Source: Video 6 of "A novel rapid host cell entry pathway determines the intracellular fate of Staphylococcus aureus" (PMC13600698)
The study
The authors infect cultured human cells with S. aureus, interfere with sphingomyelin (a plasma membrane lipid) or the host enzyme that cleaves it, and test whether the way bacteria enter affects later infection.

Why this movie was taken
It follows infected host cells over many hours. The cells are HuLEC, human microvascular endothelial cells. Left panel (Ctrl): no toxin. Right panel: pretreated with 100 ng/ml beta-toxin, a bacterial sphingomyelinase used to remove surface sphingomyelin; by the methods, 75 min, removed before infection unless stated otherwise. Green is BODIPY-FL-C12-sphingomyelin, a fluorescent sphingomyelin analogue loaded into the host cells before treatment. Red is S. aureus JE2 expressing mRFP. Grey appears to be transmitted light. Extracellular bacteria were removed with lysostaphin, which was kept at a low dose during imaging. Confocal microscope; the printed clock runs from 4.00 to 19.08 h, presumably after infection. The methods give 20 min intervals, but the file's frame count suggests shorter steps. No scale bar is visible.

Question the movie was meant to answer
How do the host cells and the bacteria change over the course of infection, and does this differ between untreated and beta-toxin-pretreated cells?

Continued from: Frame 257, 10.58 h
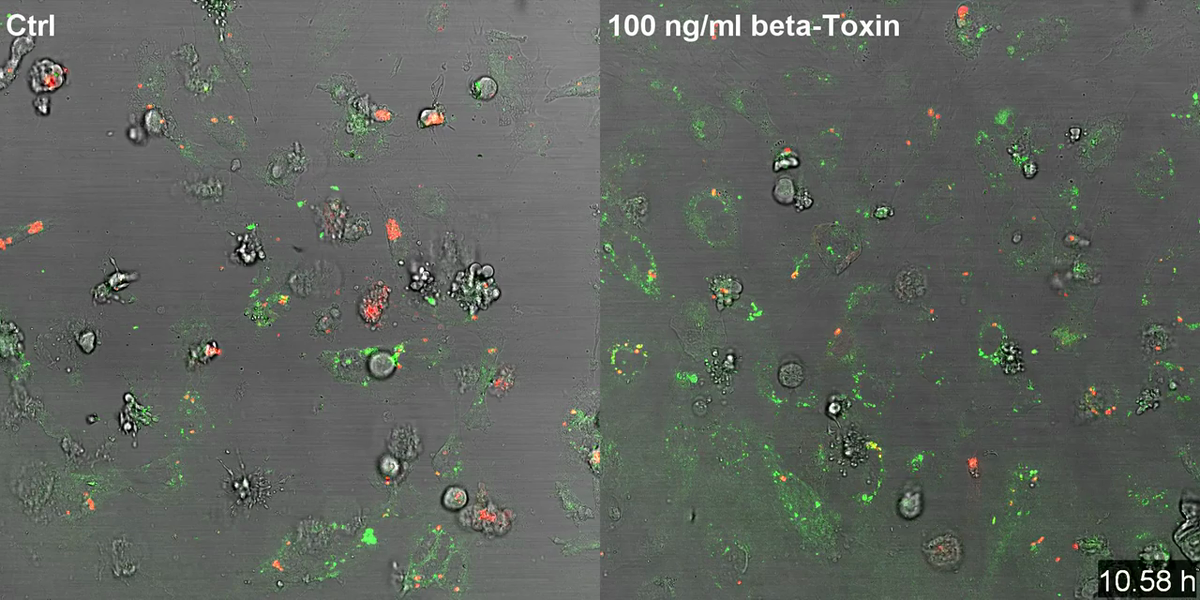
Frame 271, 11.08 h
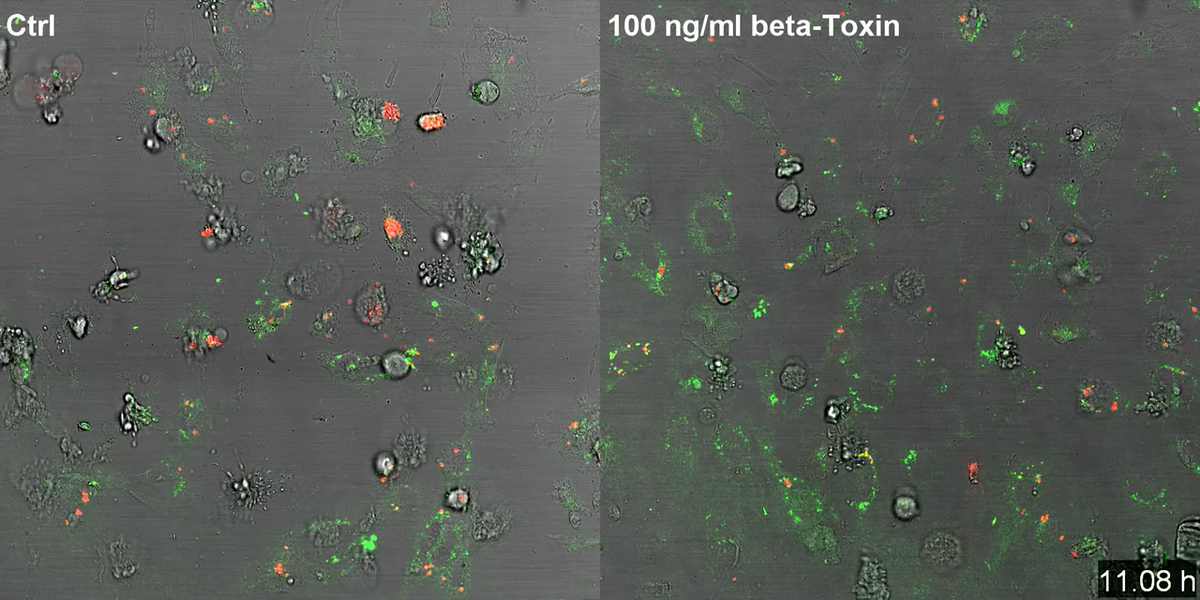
Heavily loaded control hosts are now passing from probable permeabilization to loss of bacterial signal, but not in step. One pale, granular body loses its mRFP by 10.83 h and a larger one dims then and is nearly empty by 11.08 h. The curved-band host stays bright at 10.83 h and then fades, so its bacteria outlasted the change in its body by at least a quarter of an hour. That delay fits membrane failure followed by bacterial escape or lysostaphin lysis, though focus loss could contribute. Another host swells into balloon-like blebs before its mRFP fades, suggesting water entry. The small tethered body instead stays compact and refractile, its bacteria now filling most of it, so it probably still has a sealed membrane half an hour after contracting. Two neighbours also keep dense masses, so local bystander killing is not uniform.

In pretreated cells, the previously rounded pale body loses its remaining mRFP by 10.83 h, and a blebbed body becomes a smoother oval. A ring-like cell's probe-overlapping bacteria loosen into an open arc without clear expansion, probably reflecting vesicle movement or host reshaping.

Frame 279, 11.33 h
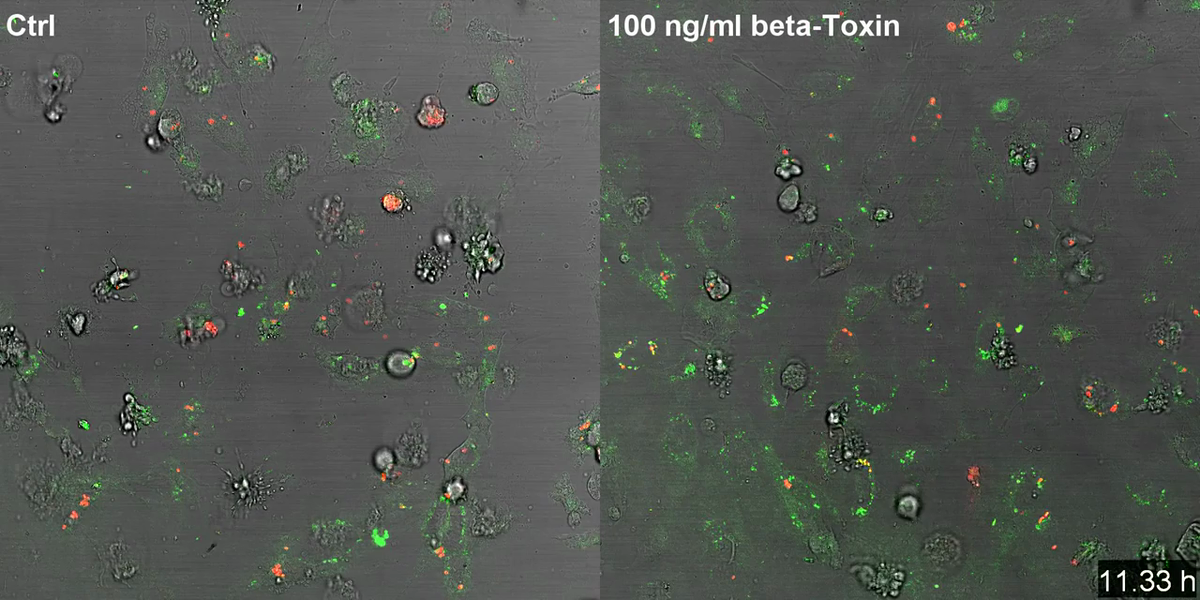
Control hosts that had kept dense bacterial masses now move on, each by one stage, within a quarter of an hour. A spread cell with an elongated mass pulls its granular margins in and becomes a small round body still packed with mRFP bacteria. A compact, refractile host goes further, swelling into a paler, lobed body through which its bacteria spread and dim, as expected if its membrane begins to fail and water enters.

Another dense mass vanishes almost completely, while the probe-labelled granular material beside it stays in focus. That selective loss favours bacterial escape or lysostaphin lysis over a focus shift, although the mass could have detached. A pale host becomes a thin-walled balloon and loses most of its mRFP, again pairing swelling with bacterial loss.

Pretreated cells change less: one bacterial cluster loosens, and a granular body at the lower border becomes a blebbed clump. The ring-like cell's bacteria remain scattered in an arc without clear expansion.

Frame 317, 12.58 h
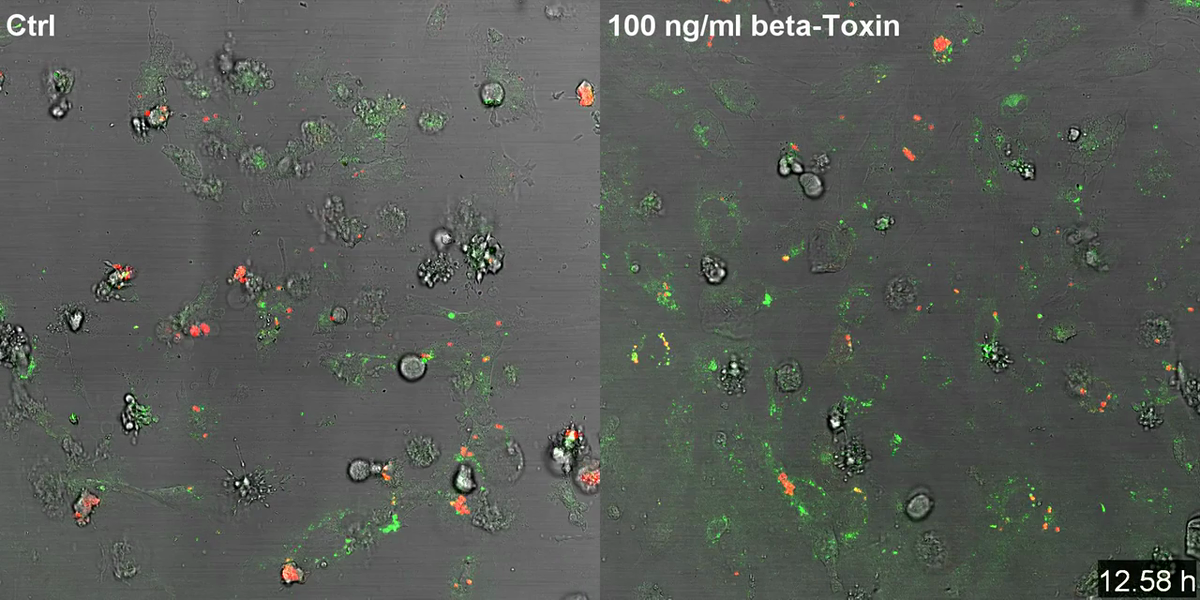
The rounded control hosts complete the path to probable lysis while fresh bacterial growth starts in cells still attached. The swelling, lobed host becomes a pale balloon by 11.58 h and has lost its mRFP by 11.83 h. The small round host stays packed at first, its bacteria spread by 11.83 h, fade by 12.08 h and are gone by 12.33 h, so it took about an hour from rounding to bacterial loss.

Beside a refractile cell, perinuclear clusters in spread control hosts enlarge steadily from 11.58 h, consistent with division. Two loaded hosts contract, one to an angular body on a long, thin process. Bacteria also brighten within a knobbly, already collapsed control body, so some probably survive or multiply in corpses, sheltered from lysostaphin, though focus may contribute.

In a spread pretreated cell, a small focus likewise grows into an elongated mass, showing that late replication persists after beta-toxin. Another cluster disappears by 11.83 h. The ring-like cell's probe-overlapping bacteria still show no clear expansion.

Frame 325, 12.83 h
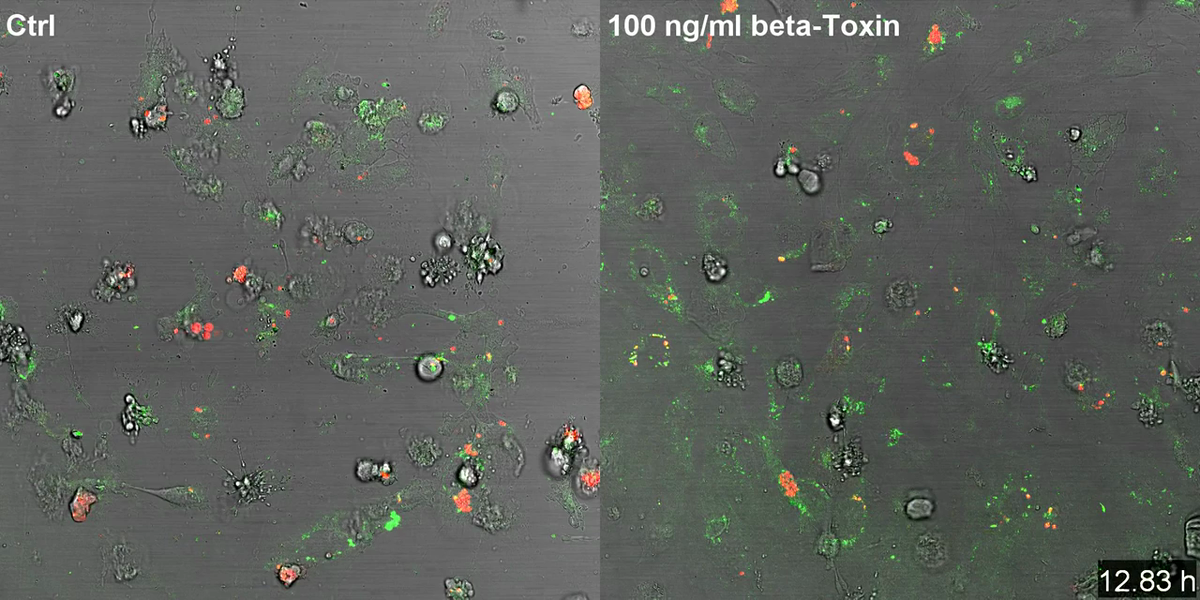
Infected hosts in the control culture are still losing their spread shape, while bacteria in cells that remain attached gain ground slowly. A granular control cell beside a round body draws in to a compact, refractile knob around its mRFP bacteria, an early contraction with only a modest load. A spread cell near the angular, loaded host narrows into a spindle with thin processes. On a control body that has already collapsed, two smooth, evenly mRFP-filled globules become three; their even filling suggests blebs or vacuoles holding released mRFP rather than dividing masses. The knobbly body whose bacteria had brightened starts to lose its refractile form, and its mRFP shrinks. One round control body carrying a bacterium instead looks flatter, either partly re-spreading or losing turgor.

In the pretreated culture, the late elongated mass becomes a little bulkier and less regular, consistent with continued replication. The ring-like cell's probe-overlapping bacteria, recently in separate arcs, again trace a nearly closed perinuclear ring without clear growth. This supports vesicle movement over escape, and suggests the host still holds them in an organized, perhaps membrane-bound, arrangement.

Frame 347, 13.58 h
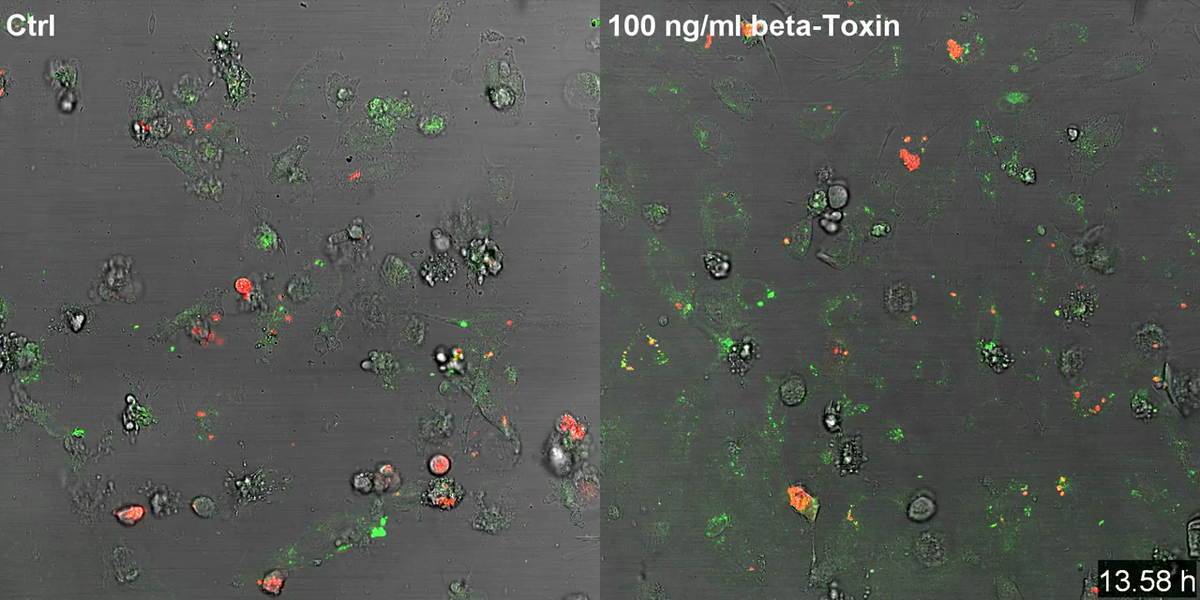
Another group of control hosts passes from contraction to probable lysis, and dense replication now tips the late-growing pretreated cell into the same path. The packed control host at the field margin keeps its compact form until 13.08 h, turns pale and granular by 13.33 h, then swells and loses its mRFP by 13.58 h, again fitting water entry before bacterial escape or lysis. The knobbly control body whose bacteria had brightened follows, swelling by 13.08 h with diffuse mRFP that is nearly gone by 13.58 h. It was therefore probably a contracted host whose membrane had held until then, not an inert corpse. The loaded, angular control host rounds into a smooth, packed body by 13.33 h as its spindle neighbour retracts. Near a granular loaded host, a smooth sphere full of bacteria appears, probably another infected cell rounding up, although a large bleb is possible.

A smooth round control cell with few bacteria breaks into blebs by 13.08 h, and the elongated cell beside it contracts later.

In the pretreated culture, the elongated mass thickens and its host becomes angular on a thin tether by 13.58 h. The ring-like cell's bacteria draw into a smaller, open arrangement without clear growth, so their perinuclear order is less stable than I suggested.

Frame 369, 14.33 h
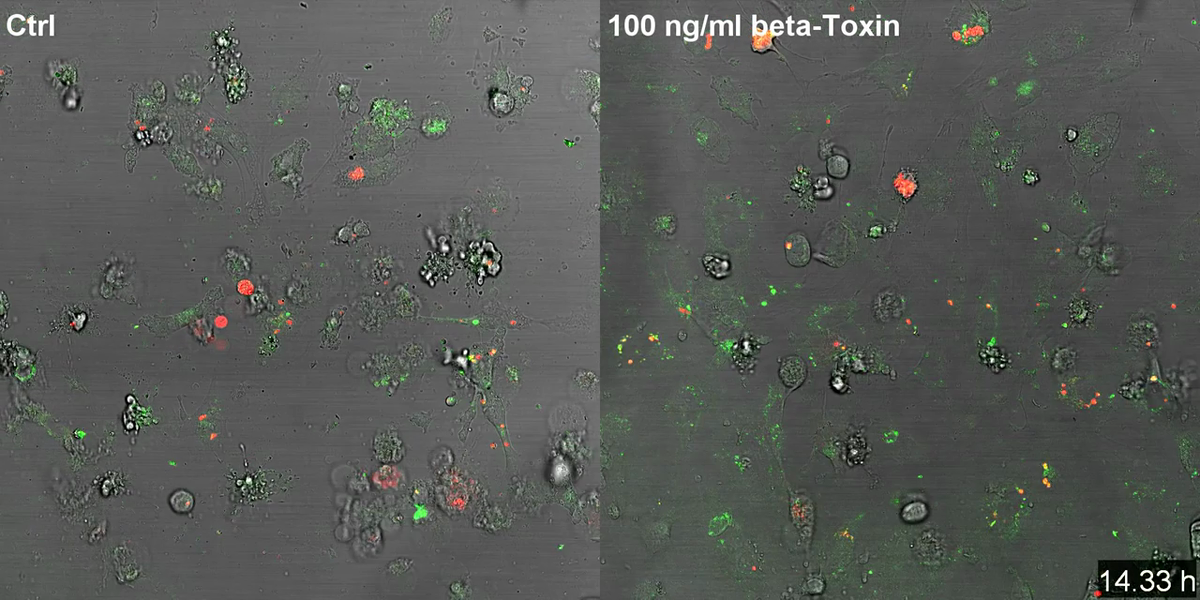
Several loaded control hosts now lose their bacterial signal within a quarter of an hour, and the remains differ. The smooth, packed sphere is emptied of mRFP by 13.83 h while its pale outline persists, which fits rupture better than detachment. Its even signal could also have been mRFP freed from lysed bacteria, so "full of bacteria" was too firm. The mass at the field margin gives way to a thin balloon that soon holds no mRFP, whereas the granular host beside the sphere swells and pales but keeps its bacteria.

A long, probe-rich control cell retracts by 13.83 h into a blebbing cluster at one of its ends, pale by 14.33 h. The packed host at its opposite tip leaves its place in the same step, and mRFP shows in the cluster by 14.08 h. The two were probably joined or one cell, so this collapse is not good evidence for death without a bacterial load. Elsewhere, one control focus enlarges, consistent with division.

In the pretreated culture, the angular tethered host draws out, then pales with mRFP dimming by 14.33 h, as two other loaded cells become granular and contract. Another cell, carrying one small, unchanged cluster, rounds up smoothly by 14.08 h without blebbing, which looks more like mitotic rounding than collapse. The ring-like cell's bacteria show no clear growth.

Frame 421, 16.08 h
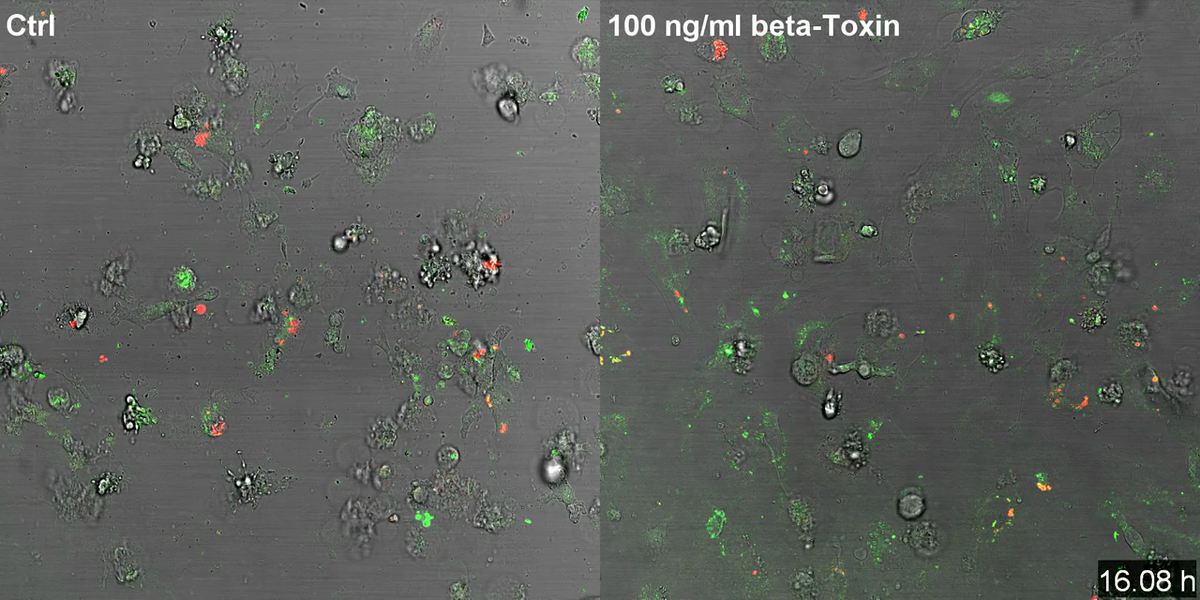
A pretreated cell divides with bacteria on board and then shows something close to the expected escape sequence. The smooth, rounded cell has split into two touching spheres by 14.58 h, its cluster with one daughter, and both flatten by 14.83 h. Infection had not blocked division here, though in other cell types S. aureus delays mitotic entry (PMC3662696). The cluster overlaps the lipid probe until 14.83 h. By 15.08 h it is longer, mostly probe-free and about twice the area, then changes little until 15.83 h, so unfolding as the daughter spread or a focus change probably contributed. By 16.08 h the mass is gone and pale, blebbed remains occupy both daughters' place. Escape followed by host killing is possible, but no escape marker is shown. The ring-like cell's bacteria stay overlapped without clear growth as that cell slips partly out of the field.

Loaded hosts in both cultures empty quickly. The compact pretreated host loses its mRFP between 14.58 and 14.83 h, leaving a granular body. A control focus enlarges until 15.08 h, then disperses and disappears by 15.58 h, while another brightens by 16.08 h.

A spread pretreated cell with little visible mRFP blebs by 15.08 h and then balloons, so swelling does not require a large bacterial mass. One evenly mRFP-filled control sphere beside a collapsed body persists throughout, probably because its membrane remains sealed.

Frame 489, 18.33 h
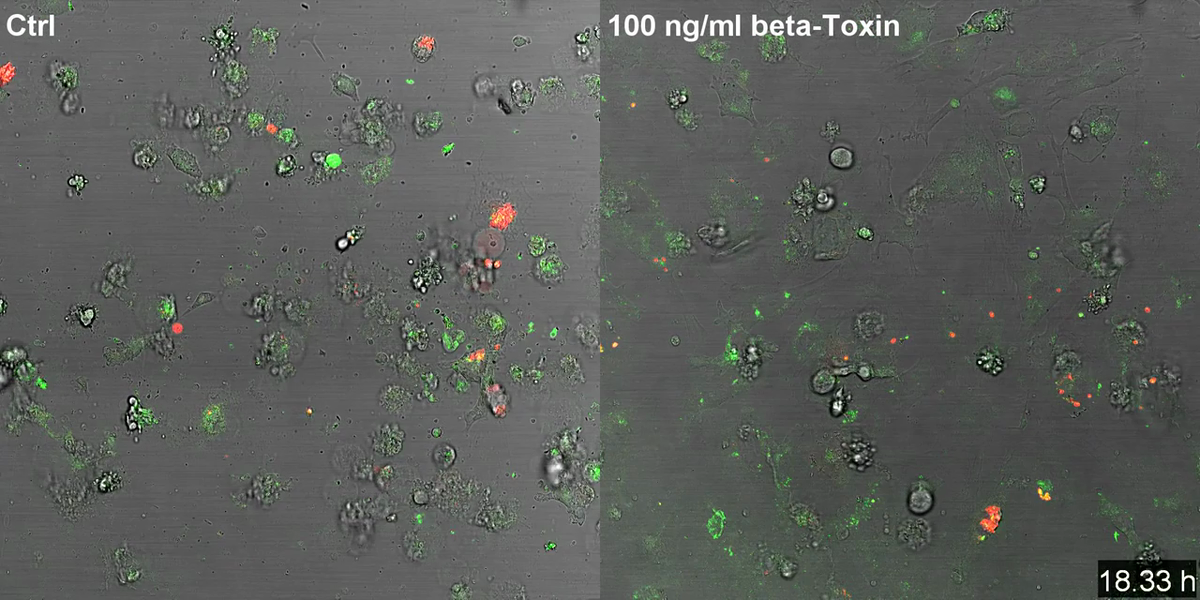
Late replication still carries attached hosts through the whole lethal sequence. A probe-rich control cell draws in around its coalescing bacterial mass by 16.83 h and is a small, refractile packed body by 17.08 h. It then swells into a pale, lobed body by 17.83 h and has lost nearly all its mRFP by 18.33 h, consistent with membrane failure and bacterial escape or lysis. Another control host contracts around an enlarged mass but empties by 17.58 h. A mass beside collapsed control cells grows about sixfold in area from 16.83 to 18.33 h, fitting continuing division. Next to it a thin-walled balloon with faint, even mRFP appears by 17.08 h and persists, probably mRFP freed from bacteria and trapped behind a sealed membrane.

In the pretreated culture, a cluster overlapping the probe at 16.08 h becomes mostly probe-free by 16.83 h, then expands until 18.33 h, almost sevenfold overall. This slower growth fits escape followed by replication better than the abrupt earlier example, although no escape marker is shown. Nearby bacteria keep their probe overlap and expand little, so probe fading alone does not explain the lost overlap; they are perhaps still enclosed. The ring-like cell drifts out of the field and can no longer be followed. A packed pretreated cell loses its mRFP by 16.33 h. The evenly mRFP-filled control sphere still persists.

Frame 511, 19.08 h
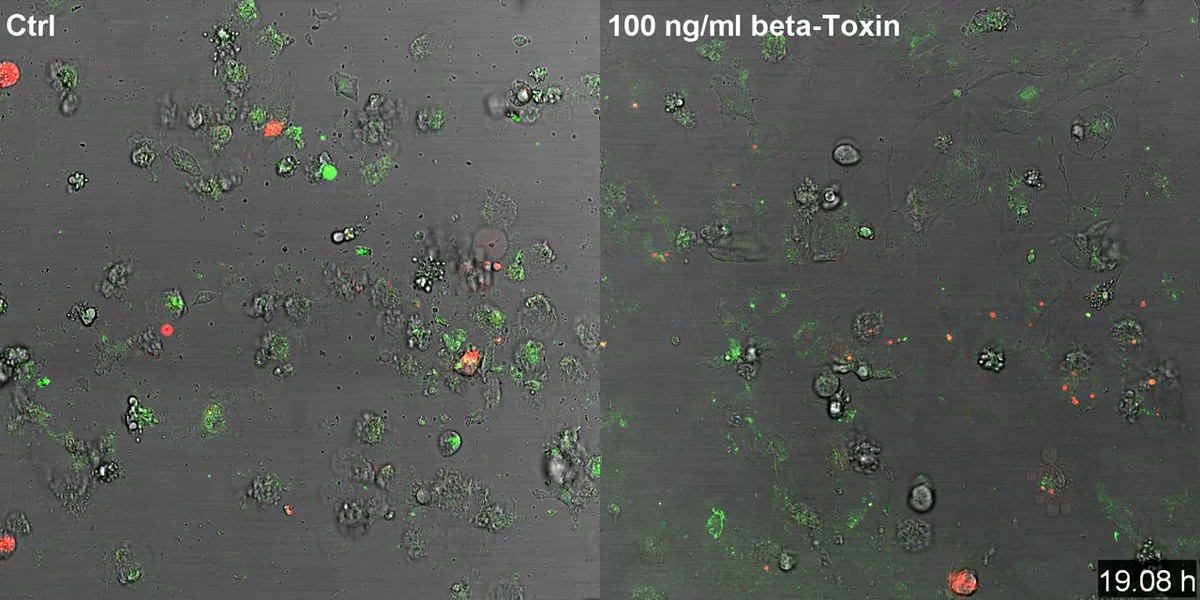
Replication, rounding and probable lysis continue to the end of the movie in both cultures. The control mass that had been growing beside collapsed cells since 16.83 h stops enlarging and rounds up by 18.58 h, breaks into dim patches in a pale body by 18.83 h and is gone by 19.08 h. The outline that remains fits membrane failure with bacterial escape or lysis. A nearby loaded host empties by 18.83 h, while another contracts around its mass into a refractile body that keeps its mRFP. A second, younger mass among other control remains nearly triples in area from 18.33 h, as expected from division.

In the pretreated culture, the host whose bacteria lost probe overlap earlier now detaches and rounds into a packed sphere, completing the likely escape-growth-contraction order. Its neighbour, whose bacteria kept their probe overlap until 18.83 h, becomes a cluster of pale balloons with faint mRFP by 19.08 h. Probe overlap and little growth therefore did not protect that host; late escape or bystander toxin could explain its collapse. Beta-toxin changes neither sequence visibly, but one field each cannot compare rates.

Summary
Endothelial cells take up *S. aureus*, and where bacteria multiply inside a host, that host usually dies. At 4.00 h most cells are spread, with single bacteria or small clusters near the nucleus. Growth starts in a minority by 5.00 h, with mass area doubling about every half hour in the fastest hosts, and loaded hosts begin rounding up by about 5.8 h. The usual order is dense mRFP mass, abrupt contraction leaving retraction fibres, then a pale, often swollen body that loses its mRFP. One control host took about an hour from rounding to loss (11.33–12.33 h). Swelling before signal loss suggests membrane failure, after which bacteria probably escape or are lysed by lysostaphin, though focus loss explains some cases. In HeLa cells, contraction likewise precedes calcium overload and blebbing (PMC7773986).

Hosts enter this path out of step, so the culture fails in overlapping rounds until 19.08 h. By then the control field is largely corpses, while the pretreated field retains more spread cells. Some sparsely infected cells also die, yet an infected pretreated cell divides at 14.58 h. A few bacteria lose overlap with the lipid probe before expanding, suggesting escape, but no escape marker is shown.

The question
The movie answers this partly. It clearly shows the course of infection: sparse bacteria (4.00 h), dense foci and collapse (6.82 h), staggered loss of hosts (10.58 and 12.83 h) and extensive death (19.08 h). Both cultures follow the same sequence, so beta-toxin does not abolish replication or host killing. The extent differs, but not as a simple delay. Dense bacterial masses cover more of the pretreated field at 6.3–7.7 h and again at 13.8–14.6 h, and far more of the control field from 8.6 to about 11.6 h, with its peak near 9.3 h. Granular, refractile material, a rough measure of rounded cells and corpses, rises from about 9 to 25% of the control field but stays near 11% in the pretreated one. The pretreated field also starts with about half the mRFP area at 4.00 h. One field per condition, without cell counts or an escape marker, cannot separate reduced uptake from altered intracellular fate.

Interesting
1. In two pretreated cells, a perinuclear arc or ring of mRFP overlapping the probe stayed nearly constant in area for hours (about 6–12 h in one, 8–15 h in the other, which then left the field). They may be dormant, killed but still fluorescent, or balancing growth with killing in a compartment; non-replicating persistence beside lytic growth is known in endothelial cells (PMC5515828). Crowded BODIPY-sphingomyelin can also emit in the red (PMC3046177), so some overlap may be probe alone. The lack of growth is fairly certain, the cause is not. Test with a growth-dilution reporter, LAMP1, an escape reporter and probe-only controls.

2. Cells with little visible mRFP blebbed or ballooned in both cultures, for example a pretreated cell around 15 h. Toxins from neighbours, bacteria out of focus or imaging stress could explain this. The collapse is clear, the cause is open. Test with uninfected imaged controls, z-stacks, toxin mutants, and caspase and membrane-integrity dyes.

3. Bacteria brightened in a knobbly, collapsed-looking control body by 12.33 h, but it then swelled and emptied by 13.58 h, so a contracted host may stay sealed and keep shielding bacteria from lysostaphin. Evenly mRFP-filled spheres beside collapsed cells persisted for hours and may hold freed mRFP behind sealed membranes. I am moderately confident in the observations, less so in the explanations. Test with impermeant dyes, high-resolution z-stacks and plating of sorted corpses.

